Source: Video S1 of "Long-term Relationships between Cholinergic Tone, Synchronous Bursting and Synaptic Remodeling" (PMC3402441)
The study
The authors grow dissociated cortical neurons from newborn rats on multielectrode array dishes, image excitatory synapses for days while recording network activity, and test what drugs acting on cholinergic receptors do to both.

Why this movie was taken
It is an example of the long-term imaging, with a baseline period followed by carbachol (CCh, 20 µM), a non-hydrolysable acetylcholine analogue kept in the dish and perfusion medium from then on. It shows several dendrites of one neuron expressing PSD-95:EGFP, a tagged postsynaptic scaffold protein. Bright puncta mark postsynaptic sites of glutamatergic synapses; their fluorescence is used as a proxy for synaptic size. Single greyscale panel; each frame is a maximum projection of 10 confocal sections 0.8 µm apart, one every 30 min for about 75 h, starting about 71 h into the experiment. Carbachol is added 27 h into the movie (cycle 196). Cycle number, clock and drug label are at top left. Field about 95 × 70 µm; no scale bar. Black margins come from frame alignment.

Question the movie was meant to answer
How do individual postsynaptic sites behave over days, and does anything about them differ between baseline and carbachol?

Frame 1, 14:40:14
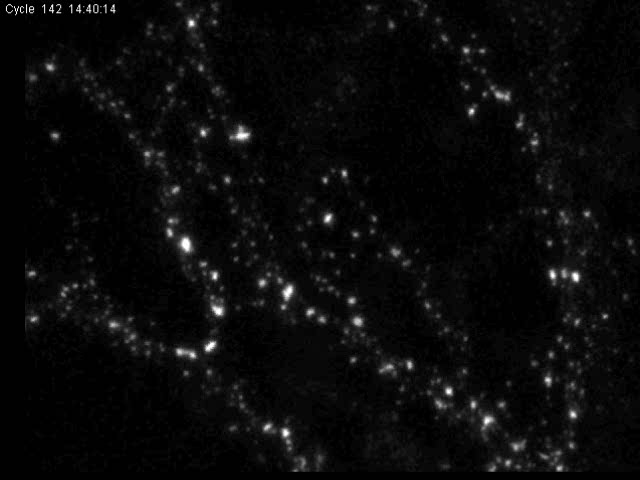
These dendrites of a cortical neuron carry excitatory inputs from other cells in the dish, and each bright PSD-95:EGFP punctum is the scaffold beneath one glutamatergic synapse, or several too close to resolve. PSD-95 helps anchor AMPA and NMDA receptors opposite the axon's release site, and bigger synapses generally hold more of it. In other studies its molecules exchange between synapses and a mobile pool within minutes to hours, so a synapse that lasts for days is a steady state continually rebuilt and free to drift in size.

Dissociated cortical networks typically fire in spontaneous synchronous bursts and lack the basal forebrain's cholinergic input. Carbachol, due in 27 h, will supply a lasting substitute by activating muscarinic and nicotinic receptors. The test is whether the altered activity and signalling change how synapses grow, shrink, appear or vanish.

For now the neuron is at drug-free baseline with a well-developed set of synapses. Puncta line several dendrites densely enough to trace them, and the shafts between are almost dark, so most visible PSD-95 is clustered. Synapse sizes are very unequal: a few intense sites, some elongated and perhaps merged neighbours, sit among many faint ones. One frame cannot show which are stable.

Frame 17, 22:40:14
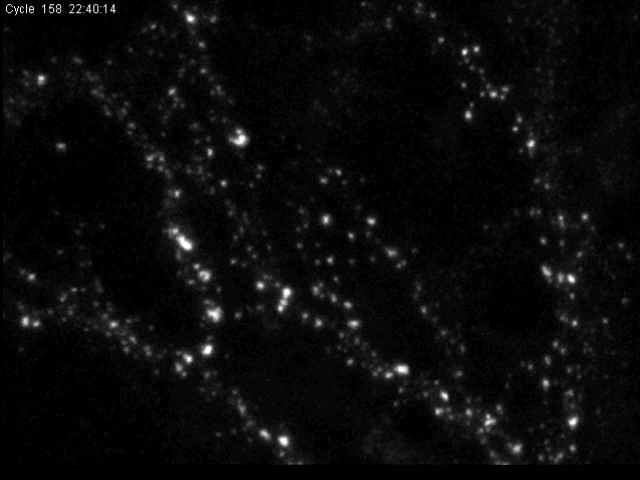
Even before carbachol, the neuron remodels individual synapses while keeping most of its excitatory contacts: over eight hours the same dendrites and most prominent PSD-95 puncta remain recognisable, but their sizes and spacing change. On the central dendrites, one bright site loses PSD-95 while a faint one nearby gains it and stays brighter, so these changes are local and opposite rather than a cell-wide rise or fall. That fits scaffold being redistributed through a shared mobile pool, probably influenced by each synapse's own input as well as by random exchange.

Some elongated sites resolve into smaller puncta. A bar near the left-hand junction separates gradually, mostly in the second half of the interval, and a bright central cluster becomes a short chain. This supports the earlier idea of merged neighbours, which probably shifted apart as spines or shafts moved; a dividing scaffold is also possible. Carbachol's effect must therefore be judged against substantial spontaneous change.

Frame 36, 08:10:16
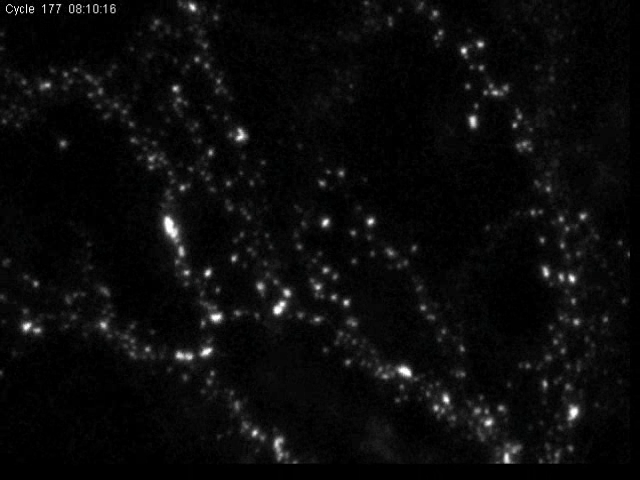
Still without carbachol, the neuron keeps most of its recognisable excitatory synapses but goes on changing their relative sizes. In the short central chain, the upper site loses PSD-95 while the lower one gains it. They pass through near equality after about five hours and end with the lower site dominant, so the hierarchy reverses gradually. On the upper-right dendrite, a lone site strengthens while a prominent one farther along fades into a loose cluster. Other sites hold steady, including two near the centre of the field, which argues against a cell-wide or focus effect. Local differences in scaffold capture and loss, driven by input or chance, would explain this.

Synapses also shift position: near the left-hand junction, scattered puncta draw into a compact row, while a clump on the dendrite above loosens, leaving a small, distinct punctum to one side. Such bidirectional rearrangement favours moving spines or shafts over scaffold division.

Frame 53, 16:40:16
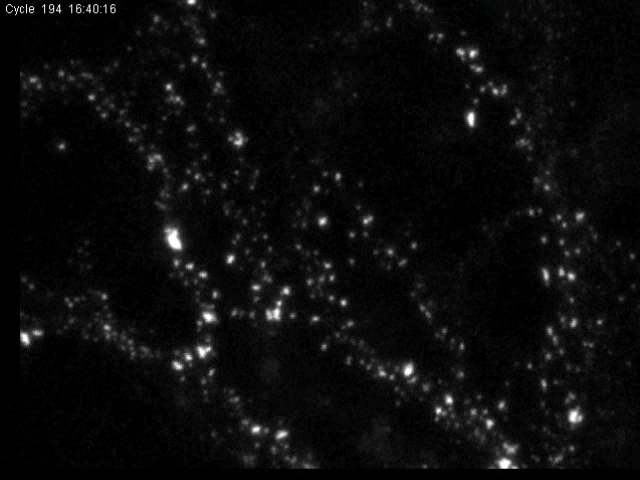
In its last hours before carbachol, the neuron keeps rearranging excitatory synapses while their PSD-95 begins to creep up. Synapses followed individually stay close to their baseline average for about five hours, then sit roughly 5% above it. That is within the scatter of single synapses but clear in the summed fluorescence, and as no drug is present, carbachol cannot have started it. The compact row near the left-hand junction was short-lived: within about 1.5 hours it breaks up, and it ends as three separate puncta. Loosening after gathering supports the idea that neighbouring synapses are carried by mobile spines or bending shafts.

In the central chain, the dominant lower site broadens about four hours in and becomes a close pair under the fainter upper puncta. It may be two synapses sliding apart or one scaffold dividing; projected images cannot separate these. On the left dendrite, the largest site alternates between elongated and compact and finishes nearer the junction, away from its trailing puncta. A small site to the right of that dendrite slowly gains PSD-95, while one beside the dendrite fades, so local control of scaffold content continues.

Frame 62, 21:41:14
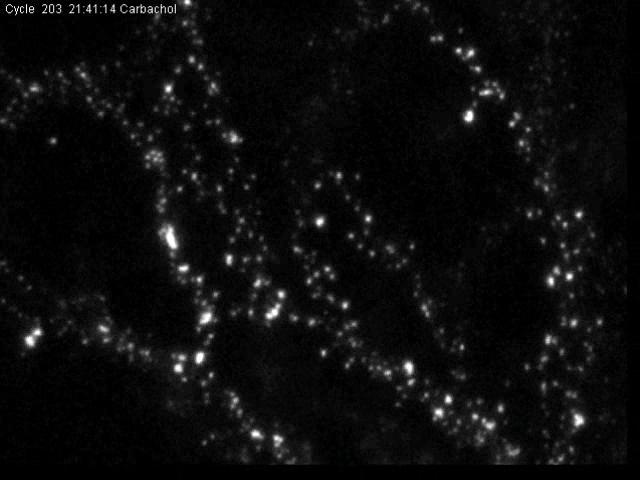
In the first three and a half hours of carbachol, these dendrites keep their excitatory synapses, and PSD-95 accumulates at many of them. Synapses followed individually rise from about 7% to 30% above their baseline average. The gain steepens as soon as the drug is present, to roughly 6% per hour against less than 1% per hour before. Carbachol has been reported to desynchronise firing in mature cortical cultures on electrode arrays (PMC3644495), so activity has probably already changed. In cortical cultures PSD-95 exchanges with time constants of about 20 minutes and 5 hours (PMC3409177), which suits a gain building over hours. A slow rise had begun before the drug, so not all of it need be cholinergic.

Local reshaping continues on top of this. At the left-hand junction, a spread bright site rounds up within the first hour, while the bar just above it compacts later, mostly after two hours. The largest site on the left dendrite narrows into a rod, and a punctum below it gradually gains PSD-95. On the right dendrite, an elongated site draws closer to its neighbours. Compaction also occurred at baseline and later reversed, so it is the general gain, rather than this movement, that sets the period apart.

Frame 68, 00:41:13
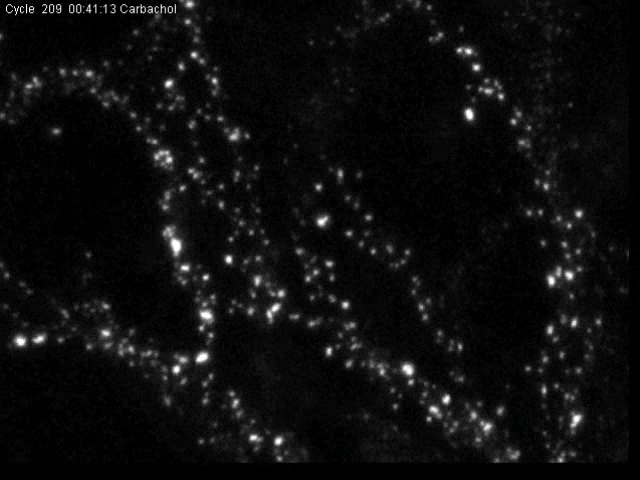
Six and a half hours into carbachol, the neuron keeps its prominent excitatory synapses and goes on adding PSD-95 to many of them: followed synapses now average about 40% above baseline. The gain is clearest on the dendrite running left from the junction, where a row of faint sites becomes distinct. The lone synapse near the centre of the field also brightens by nearly half. The isolated punctum far to the left of the left dendrite stays as bright as at baseline, so a general change in illumination or detection is an unlikely cause.

Close contacts also separate. At the far left, two touching puncta swing side by side within half an hour, crowd together again around 1.5 to 2 hours, then part in the last hour, leaving two bright, distinct sites. Both remain intact, so moving spines or dendritic shafts explain this better than a dividing scaffold. On the left dendrite, the rod shortens to a compact site with fainter puncta just above it, so the earlier compaction was partly a passing arrangement.

Between the two left-hand dendrites, a few faint puncta emerge over the last hour. Dimmer ones lay near there before and just after the drug but had faded, so these may be new PSD-95 clusters on a thin protrusion, or existing ones moving back into the imaged depth; their persistence will help decide.

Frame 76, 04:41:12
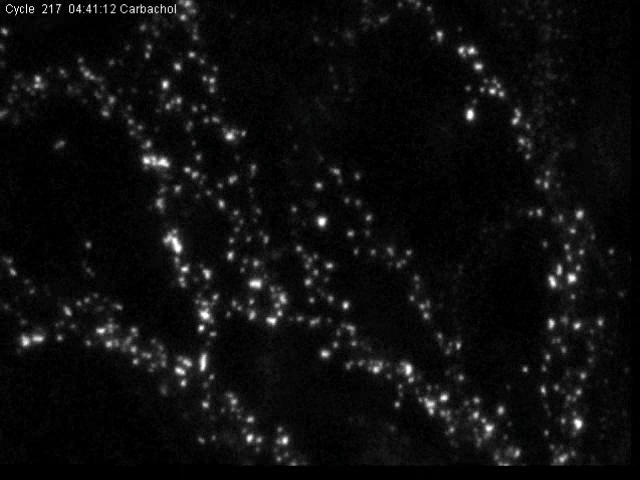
Ten and a half hours into carbachol, the neuron is still adding PSD-95 to its excitatory synapses, though more slowly: followed synapses average nearly 50% above baseline. High on the left dendrite, a ring of puncta flattens into a row, mostly after the first 1.5 hours, and its members persist. The bright site at the left-hand junction stretches into a narrow rod along the dendrite. Moving spines, or a scaffold changing shape or tilt, could produce this.

Scaffold content also shifts locally against the trend. The largest left-dendrite site loses about a fifth of its signal in four hours, and a lone punctum right of that dendrite steadily loses about a third, while a site in the neighbouring central cluster gains PSD-95 and ends clearly brighter. As at baseline, this opposite drift argues for synapse-specific capture and loss, now superimposed on a general gain.

The far-left pair crowds together again, so its earlier separation was temporary. The faint puncta between the left-hand dendrites remain, though shifted, favouring real PSD-95 clusters over a brief focus change. Carbachol has not halted remodelling; what differs from baseline is that gains now outweigh losses.

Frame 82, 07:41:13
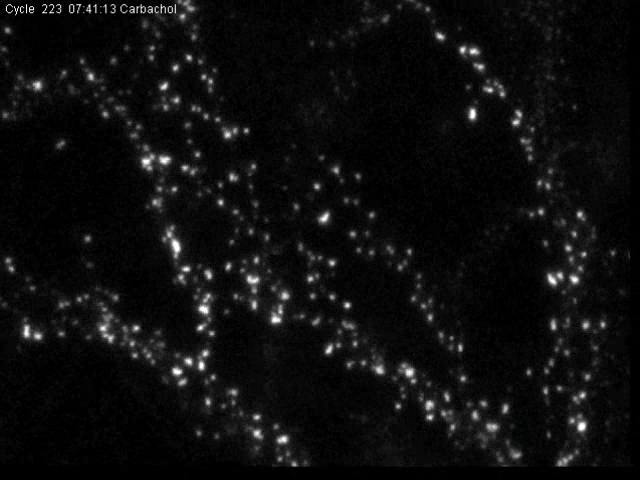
Thirteen and a half hours into carbachol, the neuron retains its prominent excitatory synapses, and its PSD-95 gain is slowing: followed synapses average about 55% above baseline, only slightly more than three hours earlier. Within this interval the conspicuous change is how neighbouring synapses are spaced. The narrow rod at the left-hand junction briefly rounds and stretches again, then resolves over roughly the last hour and a half into two puncta. That makes closely packed synapses a likelier explanation for the rod than one scaffold changing shape, although a late division cannot be excluded. The row high on the left dendrite likewise opens into two groups, beginning within the first 1.5 hours.

The far-left pair parts once more, so these contacts repeatedly crowd and separate while both persist, as expected if mobile spines or bending shafts carry them. The largest left-dendrite site stays compact and bright throughout. Between the left-hand dendrites, the upper faint punctum persists while its lower companions dwindle to one dim spot, through scaffold loss or movement out of depth. Synapses thus still move much as they did at baseline, but many now carry more scaffold.

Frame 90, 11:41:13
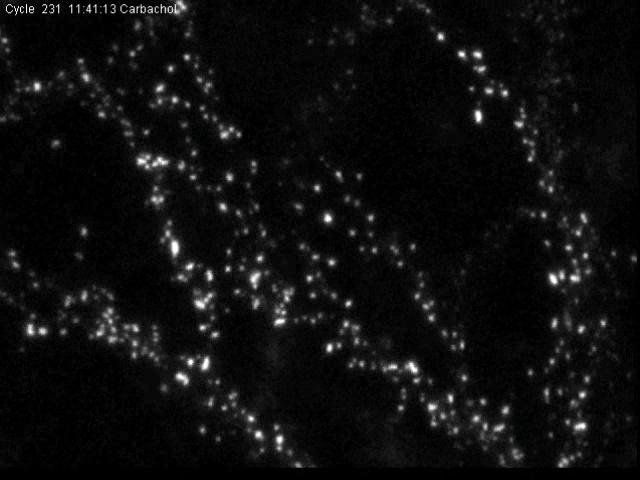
Seventeen and a half hours into carbachol, the neuron keeps its prominent excitatory synapses, and several arrangements seen earlier now reverse. The two puncta at the left-hand junction crowd into a rod along the dendrite within about an hour and a half, then shorten partway, ending as a bright but still elongated site. Having separated and rejoined, they are probably two close synapses moved by spines or shaft bending, although scaffold exchange between them cannot be ruled out. Two sites just beside them close up only near the end. High on the left dendrite, the two groups draw back into a row.

The central cluster does the opposite: its bright lower site loosens late into a short stack of smaller puncta, probably resolving overlapping synapses. Between the left-hand dendrites, the lower faint punctum strengthens again beside its persistent companion, so its earlier dimming was not permanent loss.

The scaffold gain is approaching a ceiling: followed synapses average about 60% above baseline, with little added in these four hours. Around seven in ten stand more than 20% above their own baseline, while about one in five is more than about 15% below, so the gain is broad but not uniform. Synaptic motility continues unchanged.

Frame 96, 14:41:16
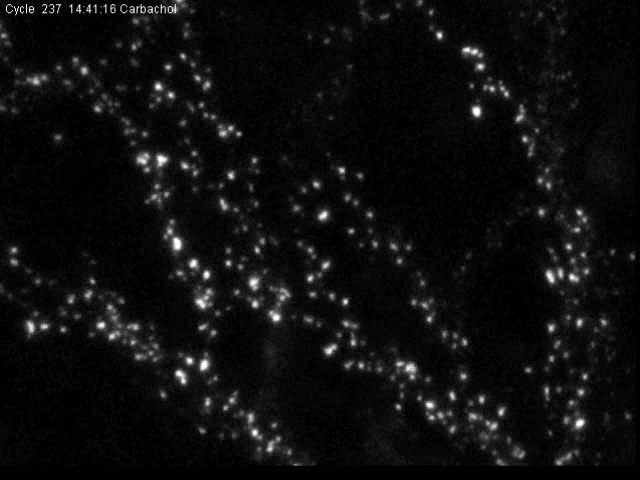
About twenty and a half hours into carbachol, the neuron keeps its prominent excitatory synapses, and PSD-95 stops rising, levelling off nearly 60% above baseline on average. One long-followed contact changes abruptly. Between the left-hand dendrites, the persistent upper punctum leaves its place roughly 1.5 to 2 hours in, while a punctum becomes visible much nearer the lower dendrite, where it stays. A thin protrusion may have retracted and carried its scaffold back; alternatively, one PSD-95 cluster was lost as another appeared, since the shaft is unlabelled.

Elsewhere, familiar rearrangements reverse. The central stack draws back into one bright lower site, and the row high on the left dendrite splits again into two groups. At the junction, the elongated site rounds up within half an hour, stretches again after about two and a half hours and is shortening at the end, with little lasting change in total signal, so its shape alone says little about synaptic size.

Below the largest left-dendrite site, a modest punctum becomes about a quarter brighter and more compact, whereas the isolated one to the upper left barely changes. Individual synapses therefore still follow their own course after the general gain has levelled off.

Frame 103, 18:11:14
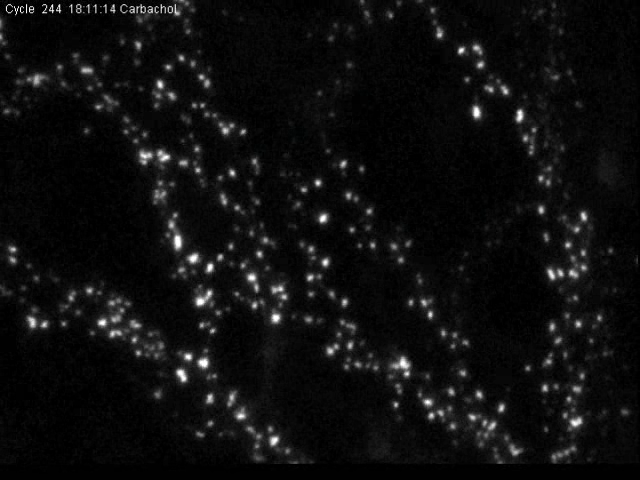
About 24 hours into carbachol, the neuron keeps most of its prominent excitatory synapses; their PSD-95 stays near a plateau about 60% above baseline, while single sites gain or lose it independently. On the upper-right dendrite, a previously diffuse site gains about half its signal, mostly within the first 1.5 hours, and compacts, while the bright lone site near it barely changes. On the lower central dendrite, a row of puncta gathers into one intense site. A prominent contact to its left holds steady and dims slightly only in the last hour. Gathering could itself raise apparent brightness without any added scaffold.

The isolated punctum left of the left dendrite held its place and brightness for at least 2.5 hours, then vanished in the last hour; a fainter one now lies about 4 µm nearer the dendrite. This resembles the earlier abrupt relocation, and again either protrusion retraction or loss plus new assembly fits.

Gains like the upper-right one also occurred at baseline, so a single strengthening synapse cannot be credited to carbachol. It is the raised average across many synapses that distinguishes this period.

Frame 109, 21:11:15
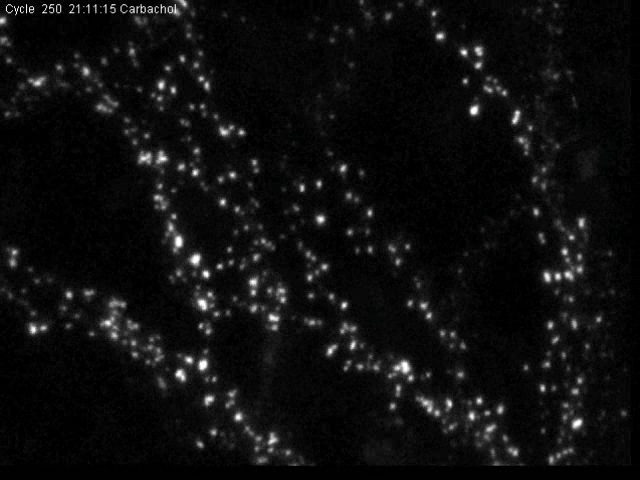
About 27 hours into carbachol, the neuron keeps its prominent excitatory synapses, and PSD-95 holds its plateau, some 60 to 65% above baseline on average, with no further general rise or fall in these three hours. The clearest event concerns the faint punctum that had appeared nearer the left dendrite. Within half an hour it lies closer still, almost touching the puncta on the dendrite, and an hour in it can no longer be told from them. A stepwise approach in one direction favours a scaffold carried inward, probably on a retracting protrusion, over loss plus unrelated new assembly, though the shaft itself is unlabelled.

The bright lower site of the central cluster stays compact for most of the interval, then opens into two dimmer puncta in the last half hour. Its repeated gathering and loosening favours closely packed synapses moving relative to each other over net scaffold loss. Near the meeting of the two left-hand dendrites, an elongated site shortens and loosens from about an hour in, then partly regathers, ending somewhat dimmer.

On the upper-right dendrite, the recently strengthened site begins to lose signal in the second half. The intense site gathered on the lower central dendrite persists, so that grouping has lasted at least three hours.

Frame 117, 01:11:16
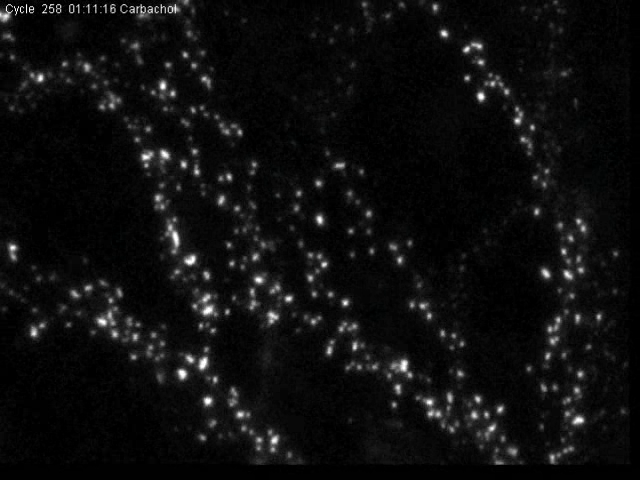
About 31 hours into carbachol, the neuron keeps its prominent excitatory synapses, with PSD-95 holding its raised level and no clear further change, while some recent gains prove temporary. The upper-right site that had brightened and compacted opens from a rod into two puncta within the first half hour and later into three. Its summed signal falls only about a tenth over the first 1.5 hours, having already begun to drop before. Overlapping contacts parting therefore explain much of the dimming, with a modest loss of scaffold, and its earlier strengthening was not lasting potentiation. The lone site near it stays bright but ends closer to the dendrite, perhaps as its spine bends or shortens.

On the right dendrite, three puncta in a row hold their spacing for about two and a half hours, then become two as the outer one brightens and the middle one disappears. The middle contact probably joined its neighbour, though scaffold transfer is possible.

The largest left-dendrite site stretches back into a rod, mostly in the last hour, while the cluster below it spreads, gathers and separates again. Shape still fluctuates much as it did at baseline.

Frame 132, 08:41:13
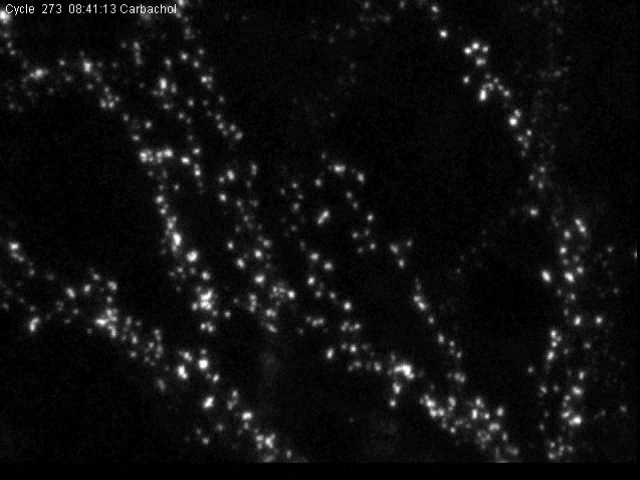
About 38.5 hours into carbachol, the neuron keeps most of its prominent excitatory synapses at their raised PSD-95 level, without a further overall change, yet even long-steady sites can be reshaped. The bright lone synapse near the centre of the field stays compact for about four hours, then lengthens progressively into an oblique, two-lobed bar while its total signal hardly changes. Two overlapping contacts may be sliding apart, or one scaffold may be elongating or tilting; whether the lobes separate will help decide.

In the central cluster, the bright lowest site holds for about two and a half hours, spreads into a short string by four hours, and remains several dim puncta. Earlier loosenings reversed, but this one has lasted at least three and a half hours, so some scaffold loss is now plausible alongside separation.

Below the largest left-dendrite site, stacked puncta draw together late into a compact group. These opposite, local changes proceed around a steady average about 65% above baseline, so the growth seen earlier under carbachol persists even though single synapses keep drifting.

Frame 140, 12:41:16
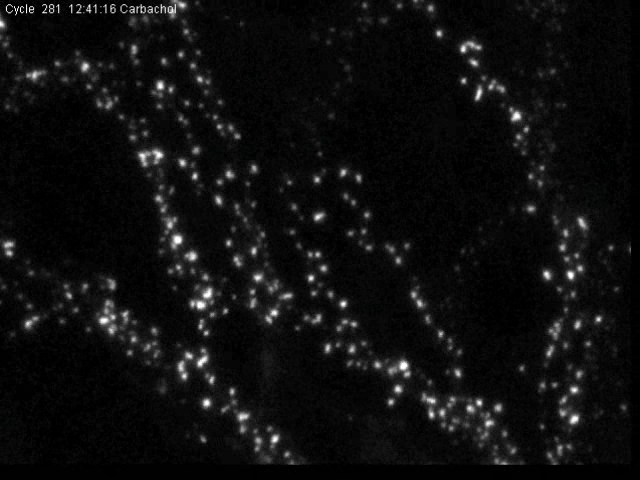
About 42.5 hours into carbachol, the neuron keeps its prominent excitatory synapses without a clear overall change in PSD-95, and the lone synapse near the centre of the field recovers its compact form. Its two-lobed bar shortens within about 1.5 hours, lengthens slightly again, then ends as a short oval. The lobes never part, so the previous note's stretching need not mean division; one scaffold changing shape or tilt now seems somewhat likelier, though two contacts could have overlapped again.

High on the left dendrite, the row gradually draws in and curls back into a small ring, an arrangement seen earlier under carbachol. On the lower-left dendrite, two intense sites do the opposite: the left one stays compact until the last 1.5 hours, then both spread into curved strings, probably as crowded synapses move apart or their scaffolds reshape.

The largest left-dendrite site also shortens late, separating from fainter puncta above. Such reversals show continuing motility, and say little about lasting changes in synaptic strength.

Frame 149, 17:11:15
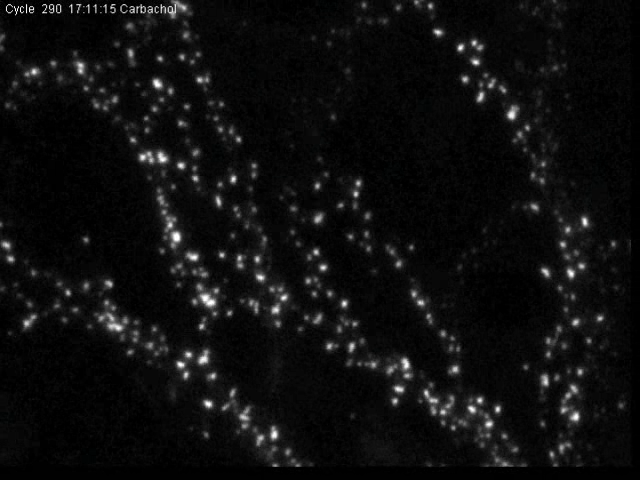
About 47 hours into carbachol, the neuron keeps its prominent excitatory synapses, with no clear overall change in PSD-95. High on the left dendrite, the ring of puncta flattens into a row within about 1.5 hours and stays that way, while an arch on the upper-right dendrite opens into separate puncta. On the lower-left dendrite, the right-hand string gathers into a rod by 1.5 hours and shortens late, whereas the left-hand one ends as distinct spots. Crowded contacts moving apart therefore explain that left-hand spread better than one scaffold changing shape.

The lone central synapse lengthens, turns and shortens again without splitting, which further favours a single scaffold changing shape or tilt.

In the last hour, a faint punctum appears in the space between the two left-hand dendrites, several micrometres from either. It may mark new or carried scaffold on a thin protrusion, but persistence must be shown before calling it a new synapse.

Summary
Each dendrite continually rebuilds its excitatory synapses while retaining most of the prominent ones, with PSD-95 rising and falling locally, probably through exchange with a shared mobile pool. During most of the 27 h baseline, neighbouring synapses changed rank and close contacts gathered and separated while the average stayed flat; a creep of roughly 5% appears in the last four to five hours.

After carbachol (about 18:10) the average climbs. Synapses followed individually stand about 30% above baseline by 21:41 (3.5 h), 40% by 00:41, 50% by 04:41 and 60% by 11:41 (17.5 h), then hold a plateau of about 55 to 65% to the end. The initial rate, about 6% per hour, far exceeds the creep before the drug. About seven in ten followed synapses end more than 20% above their own baseline and about one in ten clearly below. Movement, crowding and separation go on much as before.

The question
The movie shows that individual postsynaptic sites can persist for days while changing size, shape and position, both before and during carbachol. What differs is a lasting gain in PSD-95 on top of this. Faint sites seem to grow most, but faint sites also tended to grow, and bright ones to shrink, at baseline. Allowing for that, gain is roughly proportional, about 1.4-fold across followed sizes by 13 h. The very brightest sites exceed the display range, so their gains cannot be judged fully. The largest left-dendrite site nevertheless lost about a third, and the lone central synapse rose by nearly half, then returned near baseline.

Puncta keep similar widths, and the isolated upper-left punctum keeps its brightness until about 17:00, 23 h into carbachol, which argues against illumination or focus as the cause. The timing points to carbachol, but the small earlier rise and a single neuron without an untreated control leave causation unproven; parallel vehicle controls and network recordings would test it.

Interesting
Close contacts repeatedly merge and separate, as at the left-hand junction and the far-left pair. Mobile spines or bending shafts probably carry distinct synapses, so apparent size jumps may be crowding. I am fairly confident of the motion, less of its cause; a membrane marker with super-resolution imaging would test it.

Puncta away from the dendrites relocate toward them (20–25 h into carbachol). The upper-left one approaches in steps and merges with the dendritic puncta, so a retracting protrusion carrying scaffold is likelier than loss plus new assembly. Confidence is moderate; a membrane marker with photoconvertible PSD-95, imaged every few minutes, would settle it.

The gain levels off after about 17 h although carbachol remains. Receptor desensitisation, adaptation of network activity or a limited PSD-95 supply could cap it. Other workers report desynchronised firing under carbachol in cortical cultures (PMC3644495), so the growth may follow altered activity more than receptors on this neuron. Confidence is high for the plateau, low for its cause; recording firing alongside, blocking muscarinic or nicotinic receptors and silencing activity would separate these.

